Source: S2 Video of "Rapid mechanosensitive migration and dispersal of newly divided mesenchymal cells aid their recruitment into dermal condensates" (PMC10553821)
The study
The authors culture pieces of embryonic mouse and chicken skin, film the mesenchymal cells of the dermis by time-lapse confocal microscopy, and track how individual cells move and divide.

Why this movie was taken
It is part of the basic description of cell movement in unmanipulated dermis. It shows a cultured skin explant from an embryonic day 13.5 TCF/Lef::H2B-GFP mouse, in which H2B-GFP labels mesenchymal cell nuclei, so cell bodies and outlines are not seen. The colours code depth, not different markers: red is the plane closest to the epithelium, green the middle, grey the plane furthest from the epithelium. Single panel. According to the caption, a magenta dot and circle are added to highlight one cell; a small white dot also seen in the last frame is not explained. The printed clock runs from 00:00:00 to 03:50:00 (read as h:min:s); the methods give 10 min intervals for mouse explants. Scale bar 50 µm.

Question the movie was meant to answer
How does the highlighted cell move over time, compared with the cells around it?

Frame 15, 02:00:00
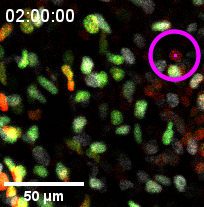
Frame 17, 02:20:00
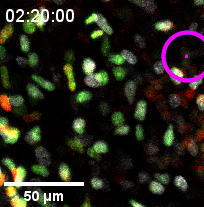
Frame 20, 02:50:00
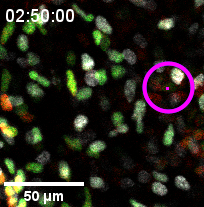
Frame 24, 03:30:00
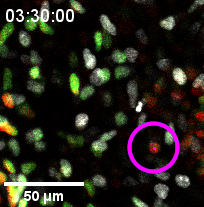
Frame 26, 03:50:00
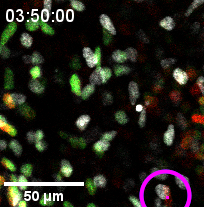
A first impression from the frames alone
Sisters start moving at very different delays, and the late one runs roughly along the old division axis. Seen: metaphase-like bar at 02:10, separated chromatin at 02:20. One daughter moves off from about 02:40; the other stays almost fixed until 03:30 and then travels about 10 µm in 20 min, away from the division site and approximately along the line that had separated the sisters, as a thin rod. The earlier sister moves in a broadly different direction. Inference: division may leave a lasting polarity or a matrix track, while sister-specific timing sets release. One pair cannot separate this from local free space.

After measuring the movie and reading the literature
Sister skin cells leave at different times
After one cell in cultured mouse skin divided, one daughter dashed off within about half an hour and the other waited over an hour, each heading roughly outward from its sister, which the source paper already shows is the usual tendency.

A mesenchymal cell near the top of the field divides between 02:10 and 02:20, and its two daughters behave as the first reader described. The upper nucleus waits until 02:40, is drawn into a rod at 02:50 and by 03:00 rests 12.7 µm away. The lower one moves only 2.4 µm in an hour, then leaves after 03:30 as a rod and covers about 11 µm in 20 minutes, whatever the threshold. Eight of nine undivided nuclei moved 2.3 µm or less in any 20 minutes; one moved 5.6 µm.

The late run lies 21° from the line that separated the sisters. One correction: the early sister also travelled outward, 44° from its own side of the axis, so both dispersed away from each other.

In two other mouse movies all nine large runs went outward, seven within 36° of the axis. Chicken cells were looser: two of six went inward. These are examples chosen by the authors.

Timing gives no support to a special sister difference. In five mouse pairs where both daughters ran, start times differed by 0 to 260 minutes, 78 on average, the same as for unrelated daughters in the set (my arithmetic). The count of unequal pairs also changes with the measure used, from two of six to three of five. Each daughter seems simply to have its own variable pause.

The paper already contains most of this. It describes a frequent pause then rapid migration, and saltatory leaps within 180 minutes. Its S1 Appendix measures the proposed angle in 662 daughters: motion is centred on the division direction, with wide spread. S1 Fig C plots both sisters of 23 pairs, several with peaks at different times. I did not open Figs 2-4 as images, only their captions and text.

The cause is untested. Shared tissue tension or matrix could direct both the spindle and later movement, since stretching aligns both. Retained processes can guide daughters, as the authors note. Inherited polarity cannot be tested with a nuclear label.

What is left is narrow: whether direction survives a long pause. Eight of eight mouse runs starting at 70 minutes or later went outward, six within 24°, but that is a handful of selected cells. Splitting the existing tracks by delay, against local matrix alignment, would settle it. The nearest other paper I opened, PMC4872764, concerns division axis, not daughter runs. This is an ordinary example of the paper's main phenomenon.

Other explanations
Rivals 1-3 are possible causes of the axis bias; none was tested directly. Rival 4 is for this pair. Percentages are judgement.
1. Shared tissue alignment (collagen or tension) sets both division axis and later runs: about 50%. For: in stretched skin divisions, newborn-cell migration and Collagen-I all align with stretch. Against: relaxed explants show no preferred angle overall. Local alignment cannot be measured in S2, which has no matrix label.
2. Retained processes or matrix tracks: about 25%. For: the authors report some cells keeping a process through mitosis and daughters following it (S5 viewed). Against: the S2 mother nucleus was nearly round, 12 × 10 µm, and cell outlines are invisible.
3. Inherited centrosome or Golgi polarity: about 15%. Untestable with a nuclear label.
4. Chance or local free space: about 10% as the reason for the bias overall, but not excluded for this single pair. A grey nucleus beside the early sister may deflect it; the sister itself blocks inward runs.
5. Artefact (drift, misidentification, focus): below 3%. Neighbours hold still and the late daughter's nuclei overlap in frames 24-26.

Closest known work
PMC10553821 (source, opened) is the nearest: same cells, and axis-aligned post-mitotic runs and pauses are measured or described. Left as new: only the sister-to-sister delay comparison and the angle split by delay; neither is established here. 
PMC4872764 (opened at passages): cells in 3D collagen often stay elongated through mitosis and the long axis predicts the division axis. Same: shape and confinement set the axis. Different: cell lines, and the passages read give daughter cell-cycle timing, not run direction or delay. 
PMC7887597 (not opened, abstract opening only): pushing forces during mitotic elongation in collagen. 
PMC6107334 (not opened, abstract opening only): condensates form by directional migration and cell cycle exit. 
Other searches returned nothing closer; the search only matches titles and abstracts.

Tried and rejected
Sisters specially mistimed: not supported; sister and non-sister start times differ equally, about 78 min (arithmetic from a check, 5 pairs). 
Result depends on the measure: with a 5-µm onset threshold, 2 of 6 mouse pairs differ by 50 min or more (S1 cyan 50/130, S2 30/80) and 4 differ by 10 min or less; with largest-run start, 3 of 5 differ by 50 min or more. Slow creep reaches 5 µm (S3 magenta B at 50 min, though it leaps at 290), while S1 cyan becomes synchronous by the second measure. 
Early sister off-axis: it is 44° from its own outward axis. 
Drift and threshold dependence: rejected. 
Randomness test against uniform angles: p about 0.0002 for 15 runs, 0.00004 for 9 mouse runs. Not relied on: chosen examples, sisters not independent, inward runs blocked by the sister. 
Against stillness of neighbours: one of nine undivided nuclei moved 5.6 µm in 20 min.

